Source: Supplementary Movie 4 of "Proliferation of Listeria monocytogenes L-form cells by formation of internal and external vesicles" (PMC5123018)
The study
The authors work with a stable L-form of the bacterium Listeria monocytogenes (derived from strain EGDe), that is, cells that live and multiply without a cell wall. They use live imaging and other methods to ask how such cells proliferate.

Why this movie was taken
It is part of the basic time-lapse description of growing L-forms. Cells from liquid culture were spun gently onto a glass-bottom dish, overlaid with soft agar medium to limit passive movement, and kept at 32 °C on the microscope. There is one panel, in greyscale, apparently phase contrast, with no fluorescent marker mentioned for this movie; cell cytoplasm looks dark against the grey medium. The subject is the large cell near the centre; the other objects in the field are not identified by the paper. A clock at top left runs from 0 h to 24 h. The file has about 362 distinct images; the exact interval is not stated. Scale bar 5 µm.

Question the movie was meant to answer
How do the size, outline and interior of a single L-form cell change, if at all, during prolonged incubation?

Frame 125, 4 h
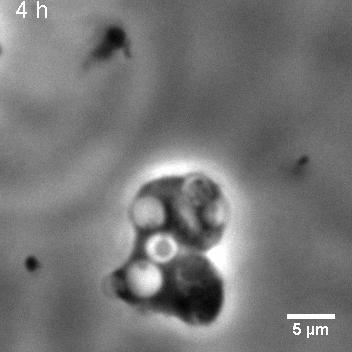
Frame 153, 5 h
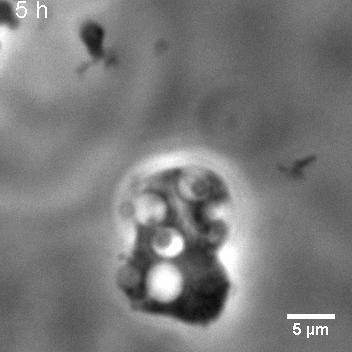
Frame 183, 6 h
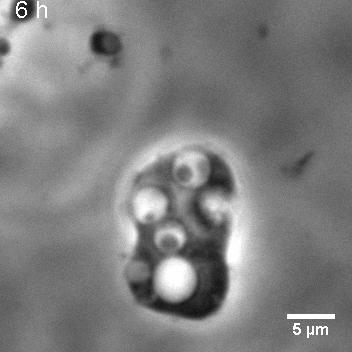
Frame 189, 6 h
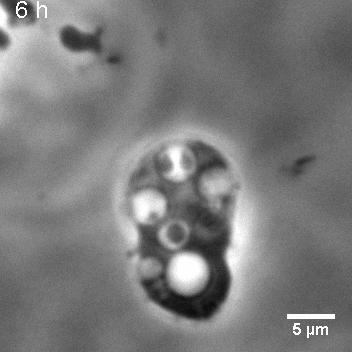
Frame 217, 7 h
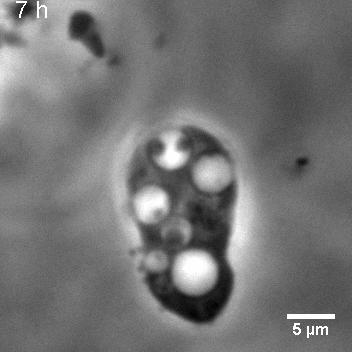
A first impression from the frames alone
Dense mobile bodies inside a pale vesicle: possible cytoplasm-filled progeny with the topology of external buds. Frames show a grainy round vesicle emerging in the upper body by about 4 h (frame 124). It then holds one or two smooth bodies about 1.5-1.7 µm wide, which change position, travel with the vesicle at 13 h and remain inside at 24 h. Their grey level is closer to the cytoplasm than to the lumen. Inference: if the vesicle formed by surface infolding, its lumen is equivalent to medium. A piece of cytoplasm pinching into it would then be topologically the same as an external bud, so the cell could make offspring inward and outward by one mechanism. Other work proposes internal vesicles as Listeria L-form daughters, but the source of these bodies is not visible here. Engulfed neighbours or inert debris remain possible.

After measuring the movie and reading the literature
Dark bodies inside pale vesicles: already reported daughters
In one wall-less Listeria cell, one or two dark round bodies really do move about inside a pale internal bubble for about 19 hours, but the source paper already identifies such bodies as internal daughter vesicles, points at them in a figure of what appears to be this very cell, and proposes that they form by budding into the bubble.

What cannot be tested comes first: the movie has no marker, DNA stain or z-stack, so the content, descent and viability of these bodies are not shown here, and their formation was not caught.

A Listeria L-form has no wall, so its membrane can fold inward as well as outward. An inward fold that seals becomes a bubble of medium inside the cell. The first reader saw dark, mobile bodies in such a bubble and suspected pieces of cytoplasm, topologically equal to external buds.

The bodies are real in this one vesicle. A mottled patch under the upper dome resolves into a round vesicle by about frames 117-125; one, then two, dark bodies are distinct by 145-161. At least one was segmented in 125 of 125 kept frames from 157 to 405, and two in 50 of 125. Dark material fills a median 26% of this vesicle and 6% of an empty-looking neighbour, though the neighbour gave small rim hits in 37 of 87 frames, so second bodies are less certain. The main body is about 1.5-1.9 µm across, changes position, and stays with the vesicle to the end. On a lumen-to-cytoplasm scale it lies at 0.24, but its raw grey is close to that of the distant medium, so grey level cannot prove cytoplasm. It grows little, r = 0.32.

The paper supplies the identity. It calls the bubbles primary and the bodies secondary vesicles, and in other cells shows GFP, RFP and DNA in the secondary but not the primary ones. Internal-vesicle transfers grew in 27% of 15 cases against 5% of 20 ruptured-cell controls, P = 0.141. Fig. 1e appears, by eye, to show this cell with arrowheads on these bodies. Fig. 6 draws the reader's topology: infolding traps fluid, cytoplasm evaginates into it, beside external buds. Budding into such vesicles is reported with electron microscopy in wall-less Exiguobacterium. Here no neck was seen, and the authors say emergence was difficult to follow, so the identity is well supported but the mechanism is untested.

None of 5 other movies repeats it; they show other processes or cannot test it.

One loose end concerns the middle vesicle: a dark body sits in a pale pocket whose corridor to the cleft darkens between about frames 125 and 137. A bud trapped by a sealing pocket is possible, but halo and saturation make this weak.

Verdict: a correct observation and a reasonable inference, already in the source paper.

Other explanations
Identity: debris about 3%; objects above or below the vesicle about 5%; optical artefact of an empty vesicle under 2%. Debris: smooth round outline speaks against it, but no composition test exists. Out-of-vesicle: the bodies stay inside the outline and travel with the vesicle, but focus changes are real and there is no z-stack. Artefact: the neighbouring PIV lacks a large body, though it did give small rim hits in 37 of 87 frames.
Origin (separate question, compatible with the SIV identity): an external bud or neighbour trapped as a surface pocket sealed. About 10% for the upper vesicle, for which no opening was seen; about 15% for the middle vesicle. For: in the middle one a dark body sits in a pale pocket that a pale corridor joins to the right-hand cleft; corridor brightness index about 0.36-0.50 at frames 71-125 and 0.18-0.28 from 131 (sampled frames). Against: the index is only half-open at best, is not monotonic (0.24 at frame 173), the best path reroutes after about frame 141, and lumen and cleft are saturated at about 254-255.

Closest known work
PMC5123018 (source, opened; nearest): same observation, apparently the same cell, same interpretation, with marker, DNA and growth tests in other cells. Left over as new: only the numbers on this vesicle.
PMC3368840 (opened, passages): earlier Listeria L-form work proposing intracellular vesicles as reproductive units; the 2016 paper narrows this to secondary vesicles.
PMC10963365 (opened): wall-less Exiguobacterium forms hollow vesicles by invagination; highly mobile daughters bud into them, with TEM of the budding stage. Same topology, different species.
PMC9500057 (abstract only, not opened): Kitasatospora L-forms take in extracellular material by membrane invagination.

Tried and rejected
A first circle fit locked on to the gap between bodies in frames 177-217, and a Laplacian blob detector missed wall-hugging bodies, returning 3 frames with bodies of 125; both replaced by reseeding and a threshold. A filter for bodies clear of the rim returned 0, so free-floating against wall-attached cannot be decided. Growth of bodies was tested and is weak, r = 0.32. Pinch-off was sought frame by frame and not seen. Fig. 1e could not be matched to a frame numerically, as the figure was not among the data folders.

